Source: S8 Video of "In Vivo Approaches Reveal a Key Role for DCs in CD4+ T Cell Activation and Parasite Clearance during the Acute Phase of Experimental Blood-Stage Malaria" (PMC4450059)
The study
The authors use confocal intravital microscopy, together with cell depletion, flow cytometry and immunofluorescence, to ask what dendritic cells (DCs) in the mouse spleen do during blood-stage malaria caused by Plasmodium chabaudi. They look at several phases of the acute infection.

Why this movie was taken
It covers the pre-crisis phase, when parasitemia is growing. A living, anaesthetised C57BL/6.CD11c-YFP mouse is imaged five days after intraperitoneal infection with 1 × 10^6 mCherry-P. chabaudi infected red blood cells, at a time of day when mature parasite stages predominate. The single panel shows the subcapsular red pulp of the exposed spleen. Green: YFP+ cells (CD11c reporter, used to label DCs; some macrophages can also carry it). Red: mCherry parasites in infected red blood cells. Overlap of the two colours looks yellow. White arrows were added by the authors to mark points of interest. The imaged volume is 28 µm deep (4 µm Z-steps), about one frame per 19 s, for about 30 min; a clock is printed at lower right. Scale bar 30 µm.

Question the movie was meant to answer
At this phase, how do the YFP+ cells behave, and do they interact with infected red blood cells, and if so how?

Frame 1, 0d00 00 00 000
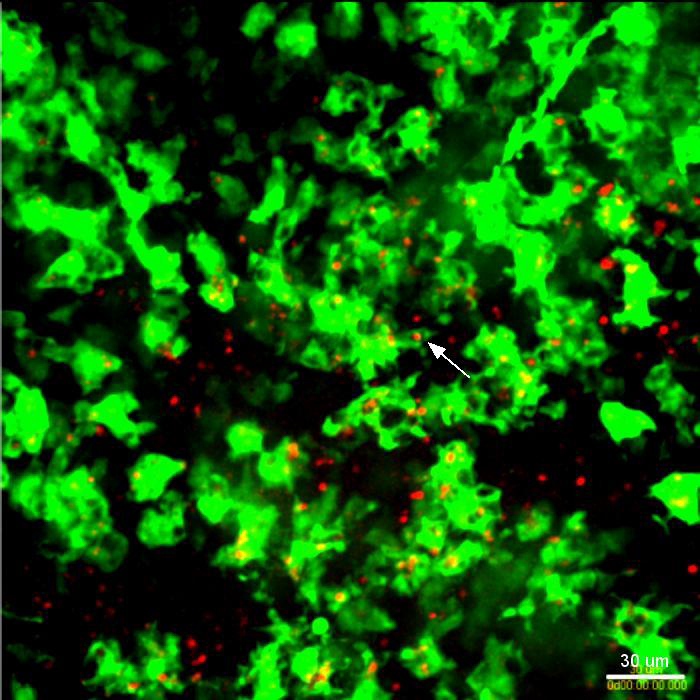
The spleen's red pulp filters blood through an open circulation: red cells leave the vessels, percolate through cords lined with phagocytes and squeeze back into venous sinuses. Old, stiff or infected red cells are delayed and can be engulfed there, mainly by red pulp macrophages. DCs also sample this blood, and from other work they can carry antigen to T cells in the white pulp. The movie tests whether YFP+ cells touch, capture or ingest infected cells while parasitemia is climbing.

At day 5 the YFP+ cells already form a dense, branched meshwork, some compact and others lacy with many processes, and some are probably macrophages. Parasites are scattered throughout. Many mCherry spots, a few micrometres across, lie free in the dark gaps, probably in blood spaces, since uninfected red cells are unlabelled. Many others sit against or overlap YFP+ cell bodies, which suggests that contact and perhaps uptake began before filming. Overlap through a 28 µm volume cannot by itself separate ingested parasites from ones lying above or below. At the arrow, a YFP+ cell appears to extend a slender process with a parasite near its tip, possibly an early capture. Only its later movement can show whether the parasite is held, drawn in or released.

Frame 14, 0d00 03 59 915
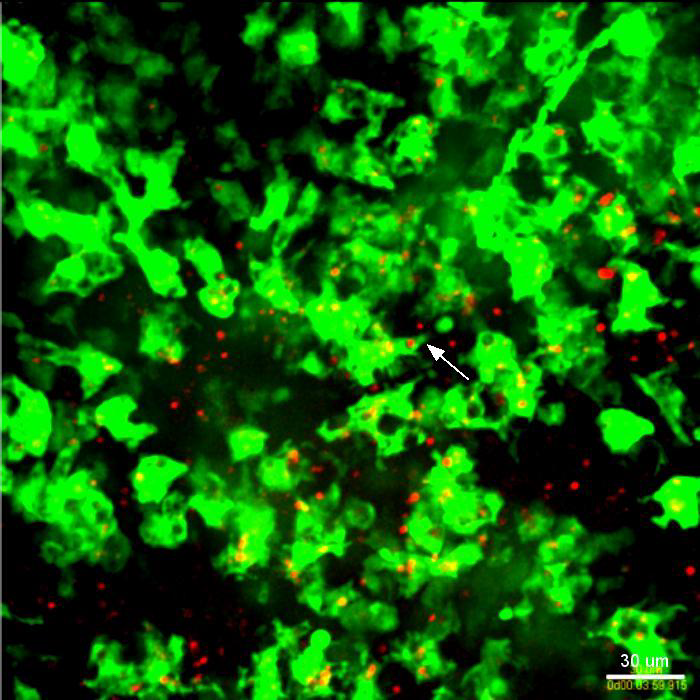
The YFP+ cells work as anchored samplers: most bodies stay in place for four minutes while their edges and processes are remodelled, probably by local actin assembly. At the arrowed contact, the cell keeps hold of its parasite. The process now looks broader around the mCherry spot, which lies perhaps 2 µm nearer the cell body. This favours stable capture over a passing bump, but engulfment is not shown.

Elsewhere, a cell to the right of that contact now surrounds a dark round space roughly the size of a red cell, possibly an unlabelled cell or a vacuole. A compact, round YFP+ body also becomes distinct near the arrowed process; it could be a small cell or fragment entering the volume.

Many apparently free parasites stay almost where they were, so they are probably retained in the cords or slow blood spaces rather than carried in fast flow. A large mCherry mass also persists beside a YFP+ cell without uptake, so proximity alone is not ingestion.

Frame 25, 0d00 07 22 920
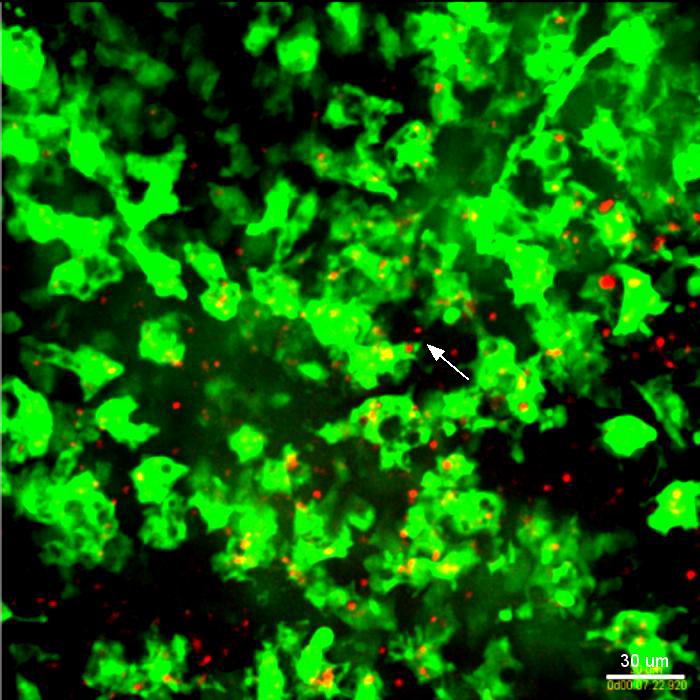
The arrowed cell still holds its parasite and now cradles it. The fine tip beyond the mCherry spot withdraws early in this interval into a short, rounded lip that still borders the parasite's far side, while a second short prong lies beneath. After allowing for a slight tissue drift, the parasite moves inward by only about 1 µm, so this supports tethering in a shallow pocket with local membrane retraction, probably actin-driven, rather than completed ingestion.

Nearby, the dark round space in the neighbouring YFP+ cell gradually fades, while another becomes clearer in a cell of the cluster below. Such spaces therefore change within minutes: vacuoles may be opening and closing, or unlabelled cells may be shifting through the network. The compact YFP+ body survives and moves several micrometres to the cluster above the arrow, which favours a small motile cell over a passive fragment.

Most bodies stay anchored, and the large mCherry mass remains un-ingested beside its YFP+ neighbour. In the gap left of centre a few free parasites disappear, but dim, diffuse YFP rises there over the same minutes. The tissue may be shifting in depth, so this loss does not show that parasites have been carried off in the blood.

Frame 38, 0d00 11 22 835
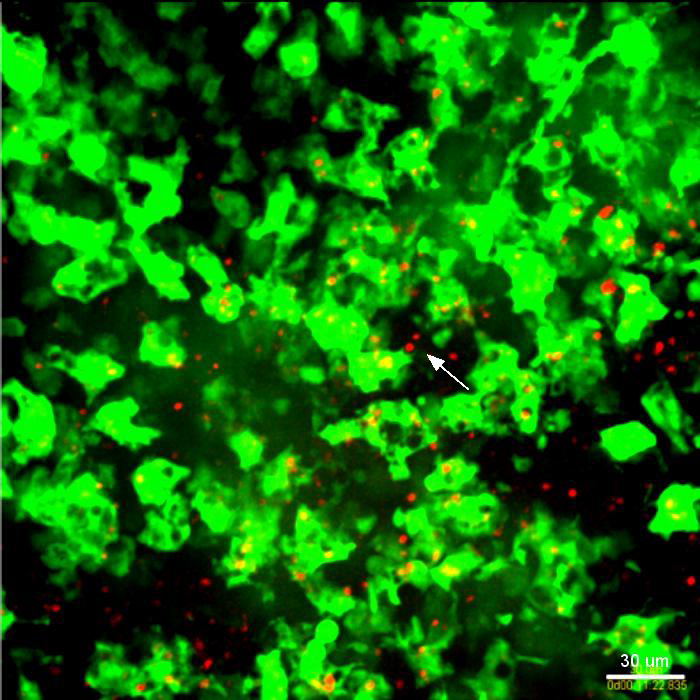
The arrowed contact is loosening rather than progressing to ingestion. The YFP lip on the parasite's far side withdraws between about 9 and 11 min. After allowing for tissue drift, the cell body moves with its surroundings while the mCherry parasite lags by about 2 µm. YFP over the spot falls to near background, yet the process still runs within about 2 µm of its centre, close to the spot's own radius. The parasite is therefore probably still touching the cell, but it is no longer wrapped: holding a parasite for minutes need not commit the cell to phagocytosis.

The compact YFP+ body leaves the cluster above and moves several micrometres into the dark gap, dimming as it goes. This supports a motile cell, probably sinking out of the imaged volume.

Most other cells remain anchored but keep reshaping. In the ring-like cell below the arrow the dark spaces narrow and break up, while a cell on the left becomes lacier. The large mCherry mass is still outside its neighbour, so nearby parasites continue to escape uptake.

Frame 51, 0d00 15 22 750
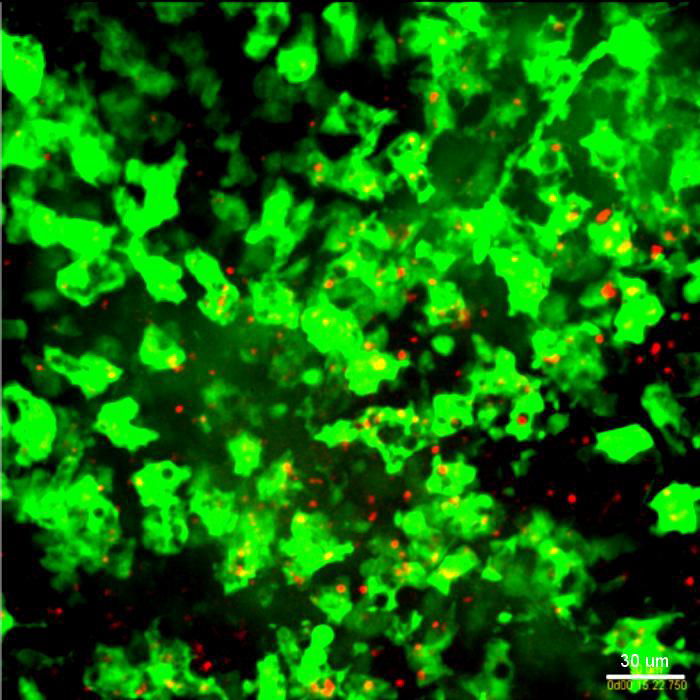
The arrowed cell covers its parasite again. After allowing for tissue drift, the mCherry spot moves gradually, by about 3 µm, back toward the cell body, and YFP once more overlaps its edge. A thin tether may be pulling it in, or the parasite may be drifting into closer contact, but it is not yet enclosed.

Stronger evidence of containment comes from the YFP+ cell to the lower right. An mCherry spot that already overlapped this cell's body acquires a round dark space rimmed by YFP, which first opens on one side and surrounds much of the spot by about 14 min. This is expected if an infected red cell excludes the cell's cytoplasm from a phagosome. Its entry is not seen, so it may have been ingested earlier, and deep wrapping could look similar. In the adjoining cluster similar spaces open, close to one that keeps faint mCherry.

The compact YFP+ body stops in the gap, rounds up and brightens, so my reading of it sinking away was premature. The large mCherry mass remains outside its bright neighbour, but a dimmer YFP+ cell on its other side increasingly overlaps it. That cell may be holding it, so the mass is not clearly escaping capture.

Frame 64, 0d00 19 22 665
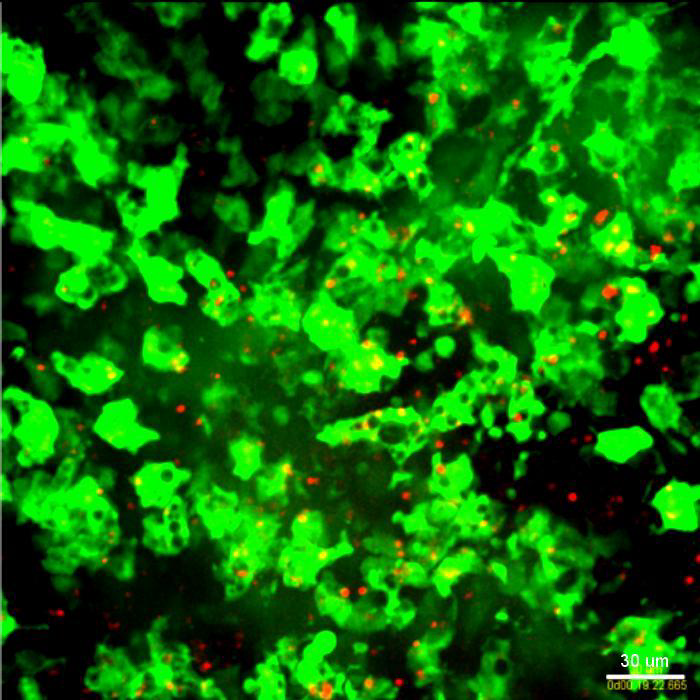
The YFP+ cells are remodelling around parasites while mostly staying anchored. The clearest change is in a cell near the lower edge: it begins compact, with one parasite at its rim and a second just beyond, then gradually spreads a curved sheet beneath both. The parasites also end slightly closer together, about 7 µm instead of 9 µm apart. This resembles a forming phagocytic cup, probably actin-driven, although a neighbouring cell's process may contribute and closure is not visible.

On the left, a two-lobed YFP+ cell already dotted with mCherry opens a round vacuole about 5 µm wide at about 16 min, with one of its mCherry spots inside. In the lower-right cell, the phagosome-like space narrows around its mCherry spot. Both fit parasites held in vacuoles, but neither entry was seen and digestion is not shown.

The ring-like cell merges several dark spaces into one larger opening, while its lower process thins and breaks up. Farther away, a long YFP+ process weakens along its lower stretch, suggesting withdrawal or movement out of the volume.

The arrowed parasite stays at its cell's edge, so prolonged contact still does not ensure ingestion. The large mCherry mass lies between its bright neighbour and the dimmer overlapping cell, and is not clearly inside either.

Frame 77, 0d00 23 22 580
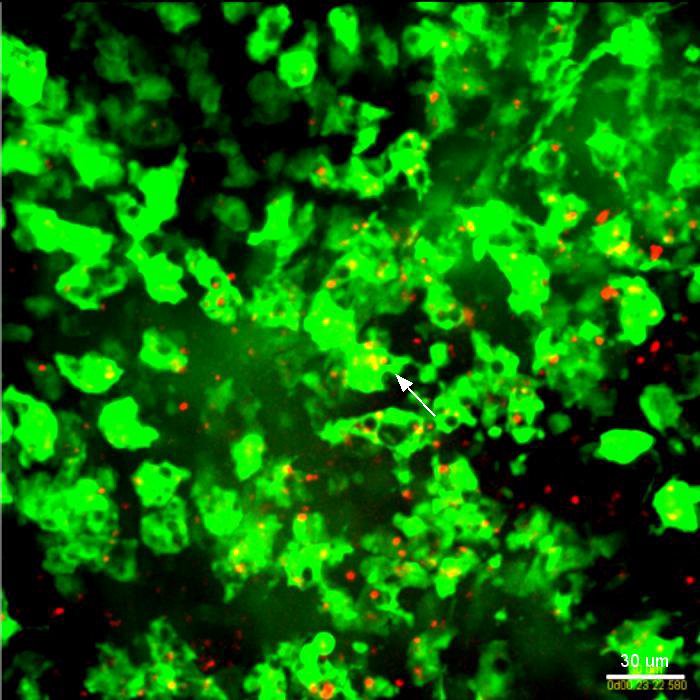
The arrowed cell now probably engulfs its parasite. From about 20 min the mCherry spot leaves the margin and moves steadily inward, about 6–7 µm in three minutes, past the base of a short pointed process. YFP progressively covers the spot while its mCherry dims. By 23 min it is distinct again inside the cell's border, beside mCherry already present there and with a small dark space on its outer side. Such steady inward travel is hard to explain by a parasite merely slipping above or below the cell. It fits phagocytosis followed by transport of the new phagosome, probably actin-driven, although membrane closure is not resolved. The larger round notch beneath the process, about the width of a red cell, is a separate pocket open to the gap and holds no clear mCherry.

The lower cup did not close, so my phagocytosis reading there looks wrong: its two parasites move apart, from about 7 to 12 µm, while the sheet shrinks and breaks up.

The ring-like cell keeps remodelling its spaces, and the neighbour to its right keeps a distinct round one. Most cell bodies remain anchored, consistent with local sampling in which some contacts fail.

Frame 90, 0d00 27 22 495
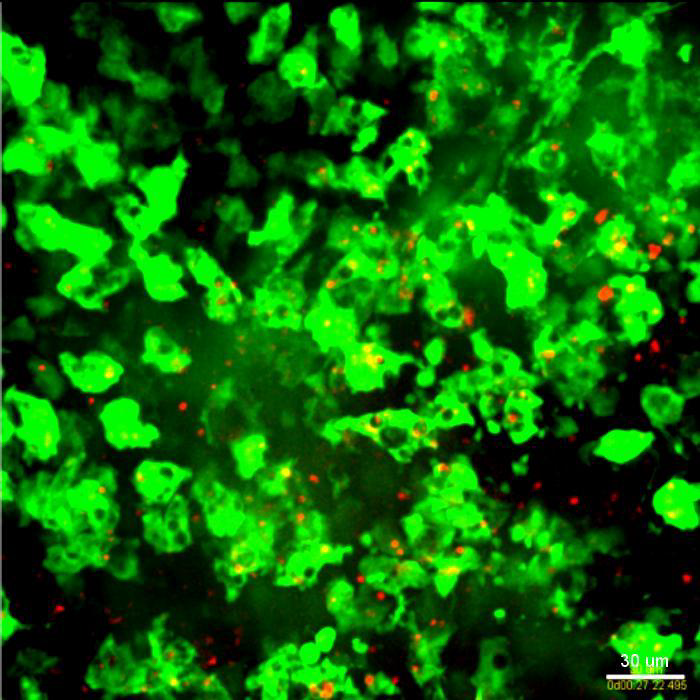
The arrowed cell keeps its captured parasite, which strengthens the case for uptake. The mCherry spot stays a few micrometres inside the border throughout, beside mCherry already there, and ends in a small dark space bordered by YFP, as expected for a vacuole that excludes cytoplasm. The pointed process stays extended and the notch beneath it remains open to the gap, so that notch was not a sealed phagosome. No distinct mCherry spot reappears outside.

In the two-lobed cell on the left, the vacuole still holds its mCherry spot. A free parasite now reaches this cell's rim and moves about 3–4 µm along it over four minutes without being enclosed: capture at the surface and ingestion are separate steps.

The ring-like cell retracts its lower process and reshapes its body around a large opening. Its right edge now overlaps mCherry that had lain just outside, and another parasite occupies a dark space farther left, suggesting fresh wrapping or overlap in depth.

The lower-right cell still retains its parasite, favouring stable internalisation. The large mCherry mass stays between its bright neighbour and the dimmer YFP+ cell that overlaps it, without clear ingestion by either.

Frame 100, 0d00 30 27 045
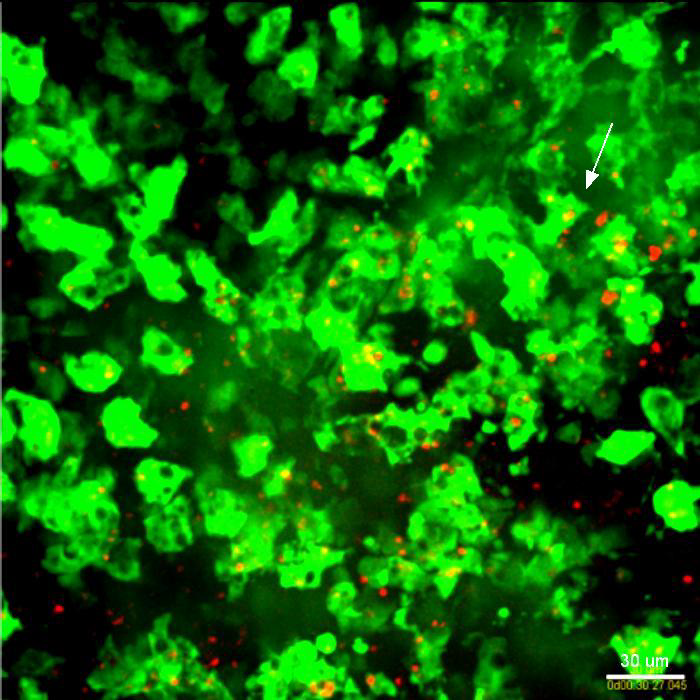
The YFP+ network ends as it began, with mostly anchored cells still sampling, and some apparent captures come undone. The ring-like cell draws in its left process, leaving a thin strand and a separate YFP+ piece. On its right, mCherry leaves a small dark space, and two parasites end at the outer rim with little YFP overlap. The fresh wrapping I suggested there was therefore either released or only overlap in depth.

On the left, the parasite at the rim of the two-lobed cell shifts about 4–5 µm to the cell's tip within about 20 s. It overlaps YFP there and is no longer distinct at the end, so it was taken up or left the imaged volume.

The originally arrowed central cell and the lower-right cell both keep mCherry within their borders, which favours retained uptake, although degradation is not shown. The new arrow marks a different cell, farther to the upper right, that holds an mCherry spot throughout this interval.

In the gap, two compact YFP+ bodies separate from about 11 to 16 µm as the lower one moves off, probably a motile cell. The large mCherry mass still touches two YFP+ cells without clear ingestion: contact is common, but visible uptake is rarer.

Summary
The splenic red pulp slows blood past phagocytes that can catch infected red cells. Here, on day 5, YFP+ cells form a dense network that already touches or overlaps many parasites at 0 min. For 30 min most bodies stay anchored while their processes and internal spaces remodel within minutes, probably through actin.

The central arrowed cell holds a parasite near a process tip (0–4 min), cradles it in a short lip (7 min), withdraws that lip so the contact loosens (11 min), and covers it again (15 min). From about 20 min the parasite moves steadily inward, 6–7 µm in three minutes. By 23 min it lies inside the cell's border, where it stays to 30 min in a dark, YFP-edged space. Phagocytosis is thus very likely, after some 20 min of surface contact.

Two other cells, one to the lower right (by 14 min) and a two-lobed one on the left (16 min), open dark spaces around mCherry they already overlapped. Other contacts fail: one apparent cup breaks up by 23 min, and a large mCherry mass stays between two YFP+ cells without clear ingestion. Small compact YFP+ bodies move through a nearby gap.

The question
Mostly answered. YFP+ cells are largely stationary with active margins, and they make frequent, often prolonged contact with mCherry parasites (0–30 min). They can also phagocytose them: the best evidence is the arrowed parasite, followed from outside the cell to inside it (20–23 min) and retained to the end. The authors' close-up movie of this cell shows the same entry and a clear vacuole afterwards. The entry of mCherry into the other two cells was not seen. Overlap through 28 µm of depth can mimic ingestion elsewhere, and membrane closure and digestion were not resolved. Contact does not guarantee uptake.

The movie cannot say which YFP+ cells are DCs. Some red pulp phagocytes are strongly labelled for both F4/80 and CD11c and help clear early P. chabaudi [PMC4585205]. Nor can it show whether capture leads to antigen presentation.

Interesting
1. Many YFP+ cells contain round, red-cell-sized dark spaces without clear mCherry, which open and close within minutes. In the authors' naive-spleen movie the cells look more finely branched and such spaces are not evident, though display and magnification differ. Infected-spleen cells may take up uninfected red cells or fluid, or hold digested parasites. The spaces are clear; their contents are unknown. Labelled uninfected red cells and a fluid tracer would distinguish these.

2. Some parasites stay nearly fixed for 30 min in gaps with no bright YFP+ neighbour, for example one left of centre, and about half of the free mCherry spots are still in place after four minutes. YFP-negative red pulp macrophages may hold them, or they may adhere to stroma or endothelium, as reported for P. yoelii in remodelled spleen [PMC4585205]. The retention is convincing, its cause speculative. Labelling F4/80, vessels and red cell membranes, then depleting macrophages, would test this.

3. In three cells a dark halo becomes visible around mCherry that first simply overlapped YFP; in the central cell it is clearest minutes after entry. The phagosome may swell after closing, or it may move to where less cytoplasm lies above and below it. Confidence is moderate for the order of events and low for the cause. A membrane label, a pH-sensitive phagosome probe and finer depth sampling would tell.

